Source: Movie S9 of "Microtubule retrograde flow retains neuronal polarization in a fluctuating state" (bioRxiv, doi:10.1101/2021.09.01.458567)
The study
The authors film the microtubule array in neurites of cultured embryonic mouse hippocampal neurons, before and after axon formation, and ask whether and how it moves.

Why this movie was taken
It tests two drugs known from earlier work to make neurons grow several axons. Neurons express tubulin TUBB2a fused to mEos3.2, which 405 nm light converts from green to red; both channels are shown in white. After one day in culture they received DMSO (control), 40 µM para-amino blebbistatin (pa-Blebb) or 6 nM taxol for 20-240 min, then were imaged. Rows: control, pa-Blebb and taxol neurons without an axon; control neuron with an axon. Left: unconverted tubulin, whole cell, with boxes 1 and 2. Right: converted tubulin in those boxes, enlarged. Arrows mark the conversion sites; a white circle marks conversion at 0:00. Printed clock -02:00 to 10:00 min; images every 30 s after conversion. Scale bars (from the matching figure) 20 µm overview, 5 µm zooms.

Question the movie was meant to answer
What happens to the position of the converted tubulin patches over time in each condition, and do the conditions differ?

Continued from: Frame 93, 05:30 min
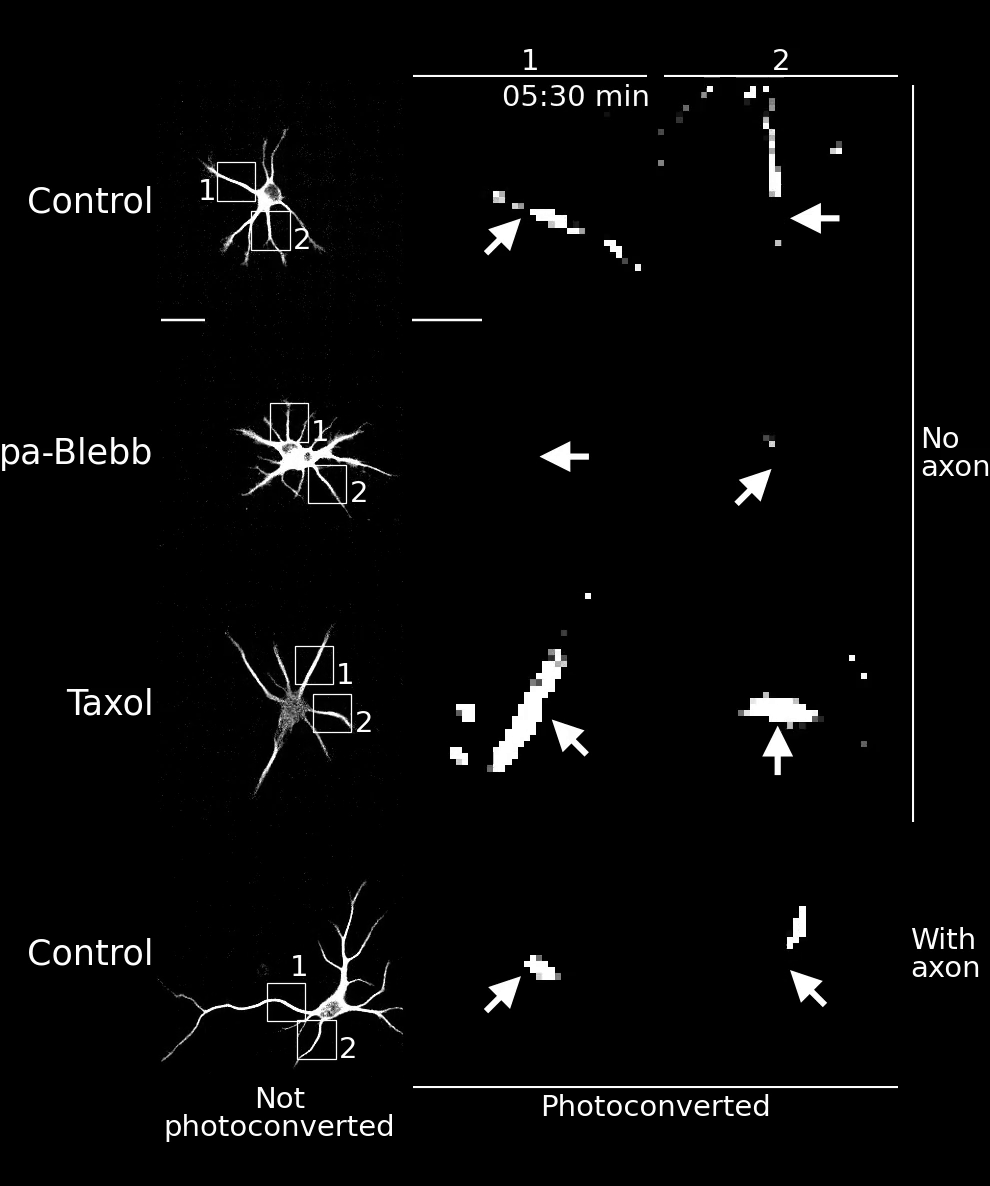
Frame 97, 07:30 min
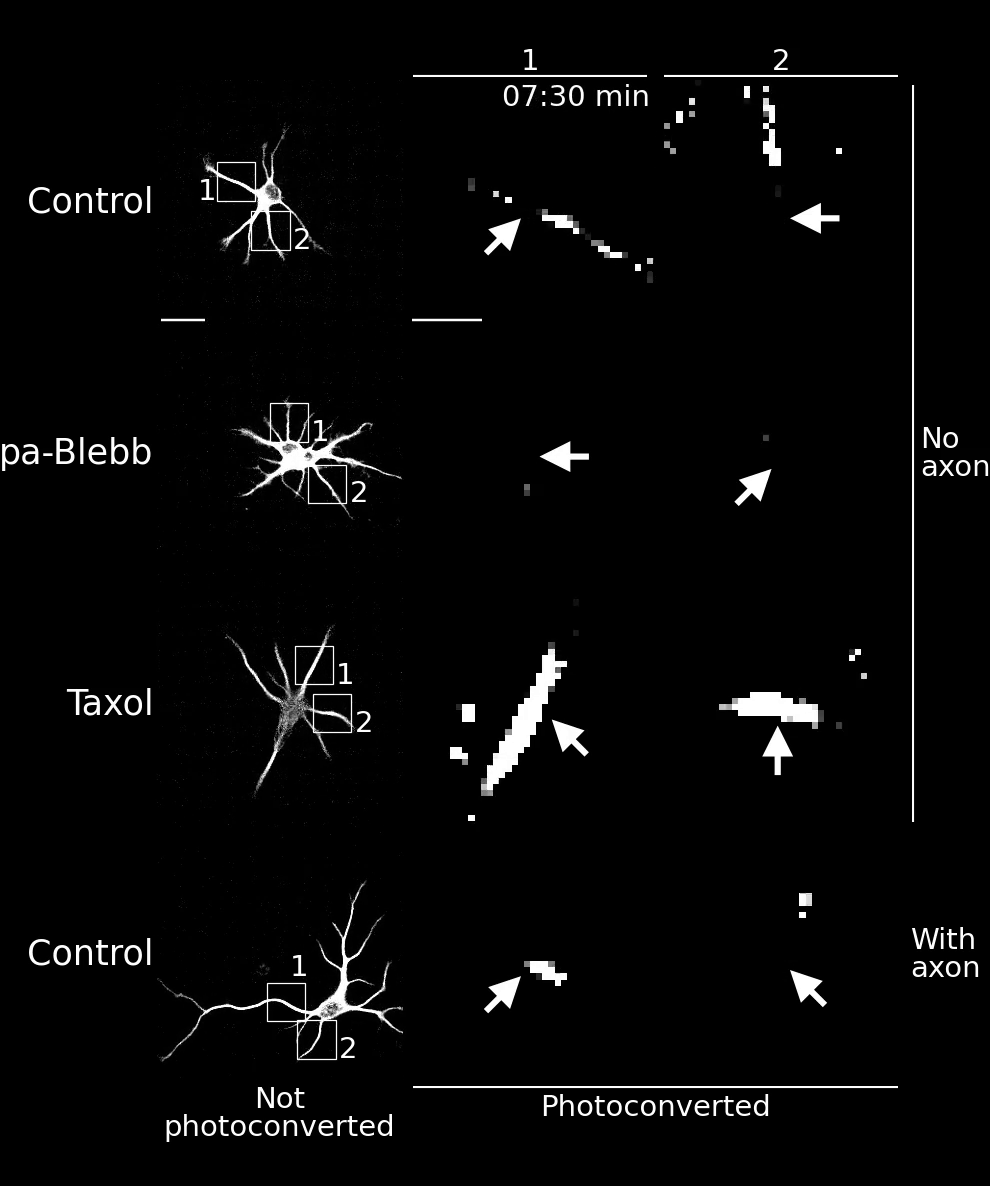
The control neurons keep moving minor-neurite arrays somaward, most clearly where a compact bulk shifts. In unpolarised control neurite 2, the thick part of the patch holds until 06:00, then moves about 2 µm somaward by 07:30, probably as crosslinked microtubules slide together. In the polarised cell, the minor-neurite front gains about 0.9 µm in two steps while the rear withdraws more, so fading still adds to transport. The axon array's centre moves another 0.3 µm somaward, to about 1.3 µm from its start, in line with slow creep.

Neurite 1's core barely moves. Its bridge to tubulin ahead appears only at 07:30, so "feeding tubulin somaward" overstated that change.

Taxol arrays extend about 1.9 and 1.4 µm somaward in small gains, while their tip-side ends only flicker, consistent with a subset of microtubules sliding.

An unsampled pa-Blebb neurite lengthens by roughly 4 µm. A faint spot somaward of site 1 recurs at 07:00 and 07:30. Together with a still fainter point at 05:00 it forms a progression along the neurite, reaching about 2 µm from the start by 07:30, roughly 0.3 µm/min. This suggests slow somaward transport with myosin II inhibited, but rests on very little signal.

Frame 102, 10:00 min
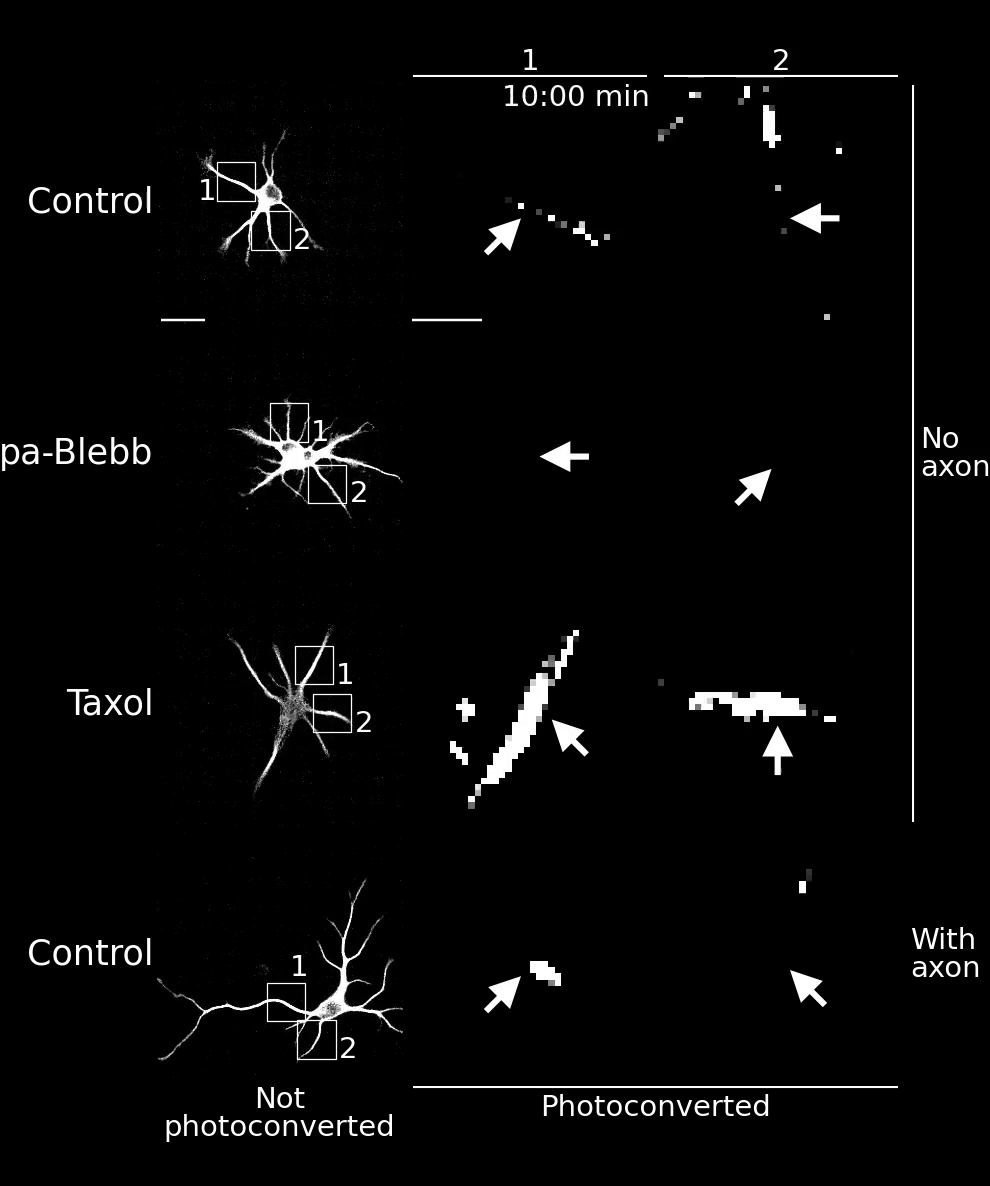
The polarised neuron carries what remains of its marked minor-neurite array somaward at about 0.6-0.7 µm/min, the front gaining roughly 0.4 µm in most 30 s steps. The rear keeps pace overall despite flicker, so transport dominates, probably by motors sliding the polymer. The axon array moves no farther in this interval, but its centre remains about 1.4 µm somaward of its start, so slow creep over the whole run stands.

In unpolarised control neurite 2, the rear holds until 09:00, then withdraws about 1.3 µm while the strand ahead thins, so polymer loss or fading adds to movement. Neurite 1's core front gains at least 1 µm by 09:30, but in the last 30 s the core fragments and the tubulin ahead of it vanishes, suggesting detection loss.

Taxol array 2 extends 2 µm somaward in small steps as its core's tip-side end recedes about 1 µm, a partial somaward shift. Array 1 thins tipward while strands persist at both ends, closer to dispersal than transport. The pa-Blebb trace is gone by 08:00, having faded below detection, so its path ends there.

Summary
Hippocampal neurites contain microtubule bundles that motors and crosslinkers may move as a whole while individual polymers exchange tubulin. Converted TUBB2a marked short stretches of these arrays, absent at -02:00 and compact by 00:30. Until about 02:30, most patches thinned or spread. The polarised cell's minor-neurite array then moved stepwise somaward, ending about 6 µm away at 10:00 (about 0.6 µm/min). Unpolarised control array 2 moved similarly far. Array 1 spread, but its core shifted roughly 2.5 µm somaward by 07:30. The axon array crept only about 1.4 µm over the run (0.15 µm/min), more than the axon itself drifted. Taxol array 1 lengthened from roughly 9 to 12-14 µm around a nearly fixed centre. Array 2's front extended almost 5 µm somaward, its core only about 1 µm. The pa-Blebb patches faded early but their traces lay somaward: array 2 about 1.3 µm by 03:00-03:30, then stalled until 06:30; array 1 about 2 µm by 07:30. Nothing remained from 08:00.

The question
The movie answers partly. Untreated minor-neurite arrays move somaward, and the axon array moves about four times less: compare 00:30, 03:30, 07:30 and 10:00 in the bottom row, where both sit in one cell. This contrast is the clearest result; another polarised neuron in the same study (Movie S3) shows it too, and rat hippocampal neurons also damp this flow in the axon while keeping it in dendrites (PMC9635826). Taxol array 1 disperses without net displacement and array 2 moves only in part, so coordinated somaward transport looks reduced but not abolished. The pa-Blebb traces move perhaps half as far as the control arrays by 06:00-07:30, which fits slowed flow but rests on very faint signal. Their fading is not diagnostic, since an untreated patch in Movie S1 also loses about 70% of its detectable area by 10:00. One cell per condition, a saturated display and unequal starting patches prevent firm drug conclusions, and no motor is identified.

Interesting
1. Taxol array 1 grows by about half while its centre stays. Stabilised microtubules may slide both ways past one another, perhaps because polarity is mixed, as in early fly axons where kinesin-1 slides antiparallel microtubules (PMC4739764); local reincorporation or threshold effects could mimic this. Confidence: low to moderate. Test: unsaturated intensity profiles, single-microtubule speckles, EB3 polarity, and acute inhibition of dynein or kinesin-1.

2. The polarised cell's minor neurite ends at roughly its starting length while its array moves about 6 µm. Its tip extends until about 04:00-05:00 and then withdraws, yet the array moves inward during the extension too, so retraction alone cannot carry it. New polymer probably refills the distal part and tubulin recycles at the soma, a treadmill-like balance. Confidence: moderate for movement within the neurite, low for refilling. Test: mark several sites along one neurite and track EB3 comets and tip position together.

3. An unsampled pa-Blebb neurite reaches roughly 7-10 µm farther by 07:30-10:00, up to the edge of the imaged field, and the taxol tips barely advance. Myosin II inhibition may release tip growth without needing the same array behaviour as taxol; chance outgrowth is plausible, since an untreated axon branch also gains about 3 µm. Confidence: low. Test: track many tips before and after adding each drug, alongside the marked array.

